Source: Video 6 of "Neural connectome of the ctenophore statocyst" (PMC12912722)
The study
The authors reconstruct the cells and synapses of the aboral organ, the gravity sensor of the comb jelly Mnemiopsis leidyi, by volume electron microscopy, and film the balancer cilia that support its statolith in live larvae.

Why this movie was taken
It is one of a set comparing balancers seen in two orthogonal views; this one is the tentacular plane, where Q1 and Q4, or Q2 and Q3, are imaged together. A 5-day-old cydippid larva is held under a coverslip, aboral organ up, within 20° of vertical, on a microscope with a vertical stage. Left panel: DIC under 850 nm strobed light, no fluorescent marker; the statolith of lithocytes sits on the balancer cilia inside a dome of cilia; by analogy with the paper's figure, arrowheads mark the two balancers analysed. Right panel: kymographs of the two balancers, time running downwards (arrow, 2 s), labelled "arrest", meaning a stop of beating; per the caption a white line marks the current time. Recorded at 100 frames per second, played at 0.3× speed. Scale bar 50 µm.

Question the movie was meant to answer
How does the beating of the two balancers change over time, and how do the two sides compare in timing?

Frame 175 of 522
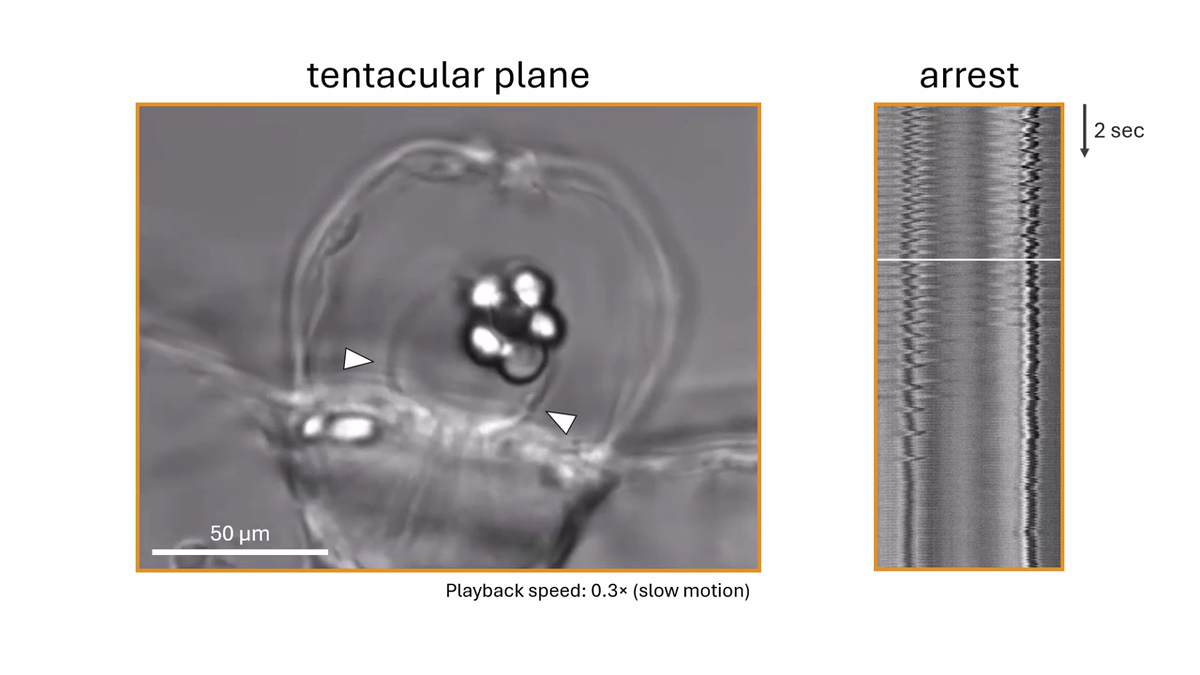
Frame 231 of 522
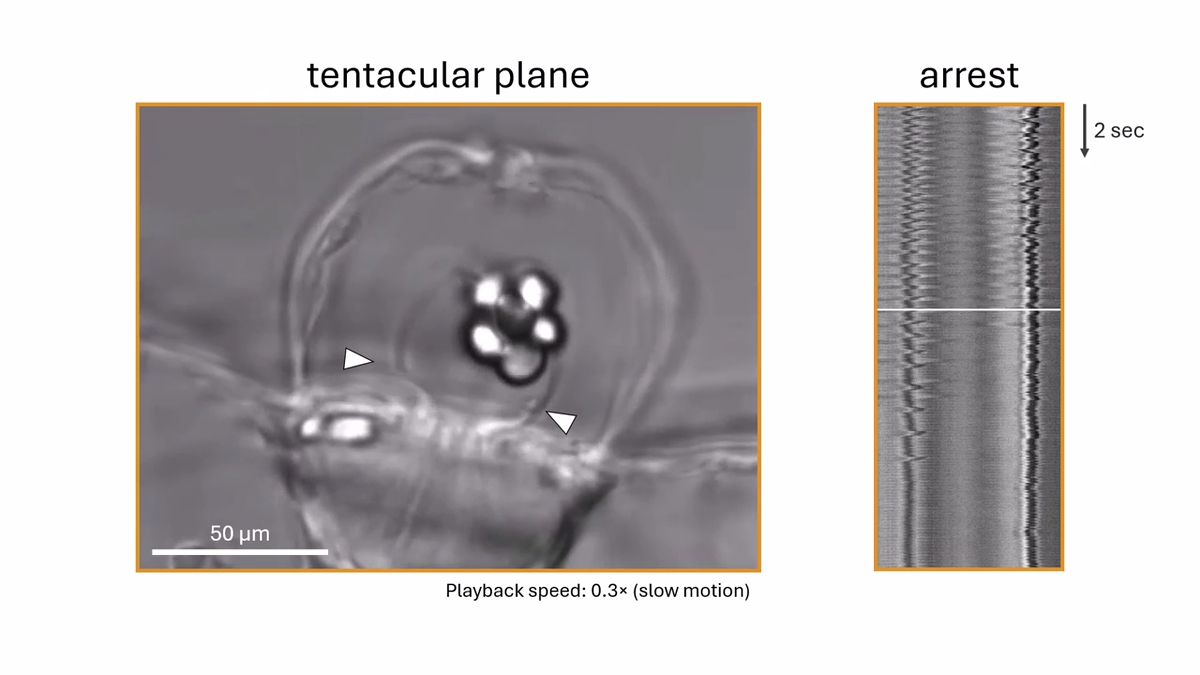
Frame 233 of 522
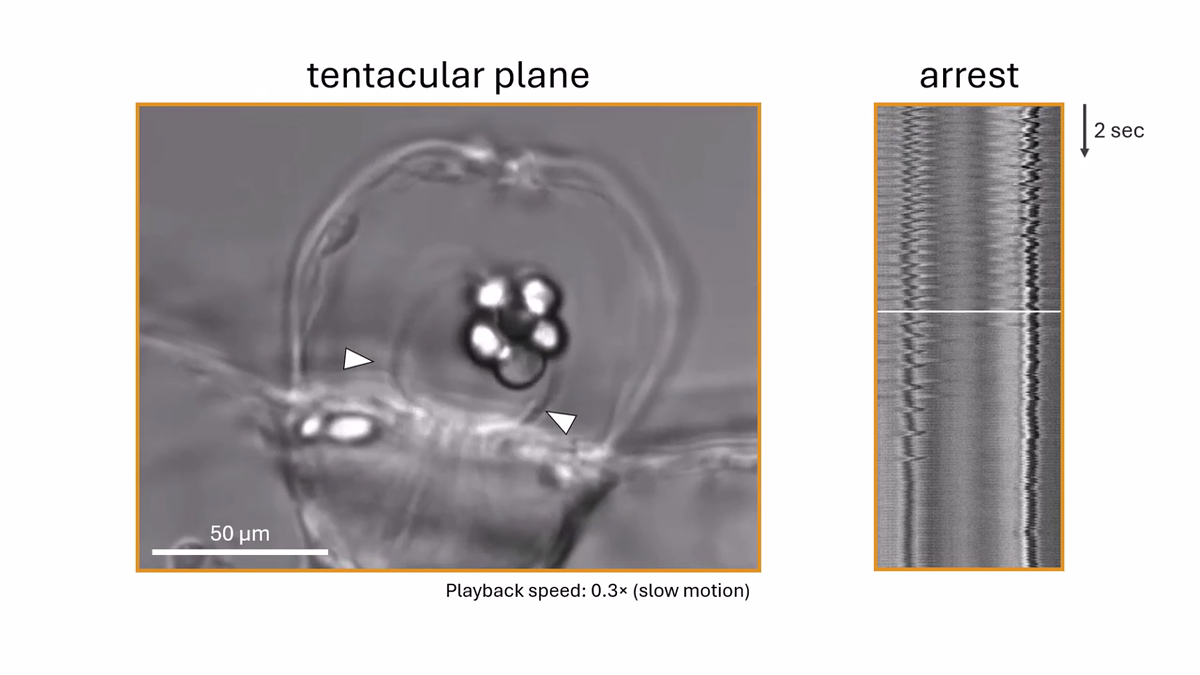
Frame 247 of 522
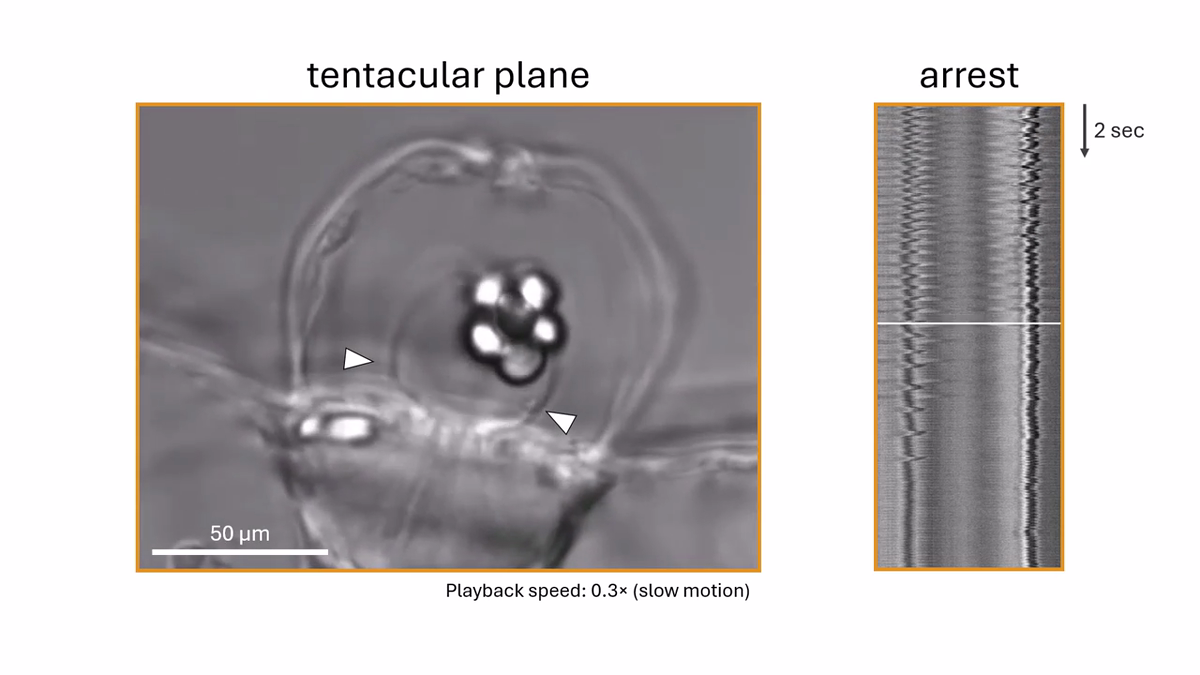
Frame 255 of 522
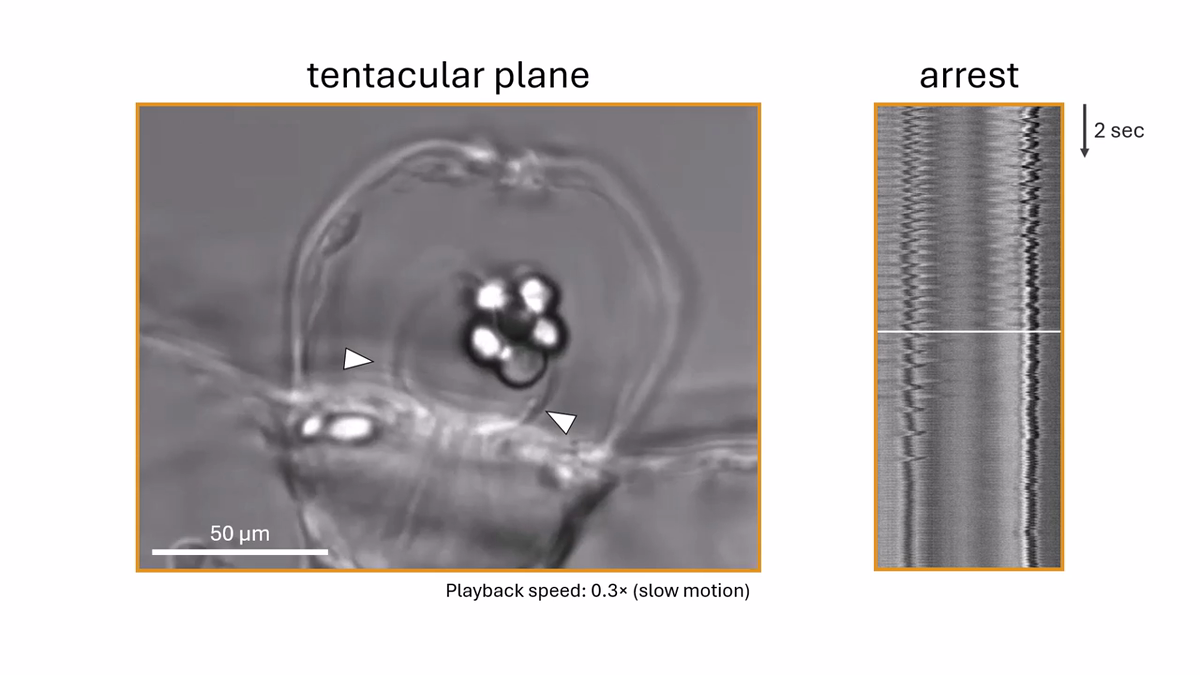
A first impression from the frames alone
The two sides stop in different ways: abrupt loss of strokes against stepwise slowing at full stroke size. Seen: the loaded side goes from large strokes to micron-scale undulations within about one of its cycles. The freer side lengthens its intervals from roughly 9–10 frames to 15, then 18–24, then nearly 30, and its last stroke is still full size. Inference: arrest on the freer side acts on the timing of stroke initiation and spares the bending machinery. The loaded side may lose initiation outright, or its stroke may be suppressed.

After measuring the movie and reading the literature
Balancer cilia skip strokes rather than shrink them
As a comb jelly's gravity-sensing cilia shut down, one marked bundle stops without visible slowing and the opposite one stops after its strokes spread out, but both keep near full-size strokes to the last, so the two sides differ in timing and not in stroke size.

Balancer cilia are the springs that hold a comb jelly's statolith, and they beat spontaneously. The first reader proposed two ways of stopping: the loaded side loses its strokes abruptly, the freer side slows in steps at full stroke size. Load itself was not measured, nothing inside the cells was recorded, and the raw recordings were not available, so cause and mechanism are untested.

I rebuilt kymographs from the pixels. The left side does as claimed: intervals go from 9-11 frames to 11-15 and then 17-29, and stroke size does not fall (rho -0.07; last stroke 1.18 of the median). The right side beats every 16-21 frames and stops after frame 147, but its last stroke is also full size (1.04). The contrast is therefore in timing, not in stroke size. The right side was already at half the left's rate when the movie opens, so its own slowing may have been missed. The small movements afterwards are not shown to be strokes.

Counting the other arrest movie, 4 of 4 marked balancers end on a stroke of usual size, and only 1 of 4 slows strongly first. In video 4 one balancer stops with no slowing. The side contrast repeats in 0 of 1 other arrest movies, though one still kymograph in Fig. 4C shows it. Against a strict all-or-none rule, 1 of 4 re-beating balancers (video 7 top) begins with strokes at 0.49 and 0.30 of its median. I think it likely, not shown, that in these arrests control withholds whole strokes. Load as the deciding factor is unsupported: larvae were chosen for equal load.

The source paper reports abrupt stops, slow beating and the offset between sides, and Fig. 4C plots full-size last strokes, but the passages read do not discuss stroke size or the approach to arrest. Fig. 5 already proposes separate neurons for arrest and for frequency, as in annelid larvae. What is left as new is the stroke-by-stroke measurement, in two movies.

A weaker lead: two out-of-focus oscillations stop at frames 246 and 326, between the marked pair, and three oscillations slow around the right arrest. This is one movie. A step fits clearly for only one of the three, and a line fits better for another. One oscillation runs 3:2 with the right balancer, so it may not be a separate bundle, and a small body shift coincides. A focal stack and more arrests would settle it.

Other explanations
1) Two mechanisms, lost initiation or suppressed stroke on the right, slowing on the left (15%). For: flat right intervals before the stop. Against: no shrinking stroke on the right. The right was at 16-21 frames when the movie opens, a range the left reaches only late, so earlier slowing may have been cut off. One event per side cannot decide; a longer recording is needed.
2) Load sets the mode (8%). For: the statolith sits nearer the right base; frequency depends on inclination (paper). Against: load unmeasured, larvae chosen for equal load, video 4 top stops abruptly. Untestable here.
3) Mechanical disturbance as sole cause (8%). For: statolith x shifts about 0.8 um and the body patch about 0.4 um between frames 60-120 and 150-160, and image change peaks at about 120-160, around the right arrest. Against: much of the drift precedes 147; no comparable shift at 398.
4) Imaging artefact (4%): near-duplicate frames exist and out-of-plane motion is unseen, but the right cilium stays sharp after frame 150 and stays still for 370 frames.

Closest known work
Nearest: PMC12912722 (source paper, opened): same recordings, arrest offset and frequency; left as new is only the stroke-by-stroke measurement (size kept, interval changed).
PMC5531833 (opened, passages): Platynereis larva, cholinergic arrests and serotonin-raised frequency; same idea of separate control of stopping and frequency, other animal, no such stroke-size analysis in the passages read.
PMC7017327 (opened, passages): review listing arrests and frequency changes as separate controlled features, calcium-dependent closures.
PMC10272528 (opened, passages): ctenophore comb cilia, one spike per stroke; NO arrests them; amplitude could not be quantified; other organ.
Tamm 1980/1982/2014/2015 and Lowe 1997, cited by the paper, were not found by search and not read; they may already describe this pacing.

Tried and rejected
Undulations as passive motion driven by left strokes: not above shuffled null. Stroke loss before arrest in marked balancers: none. Arrow as real time: fits playback. Spurious left peak at 266 removed by eye. Video 8: two isolated slow-side strokes per panel, by eye only. A clean rate step in all three other oscillations: not supported for right-behind. 1:1 locking of right-behind to the right: absent, but 3:2 present. Failed runs (memory in a check, scale bar) were redone in checks.

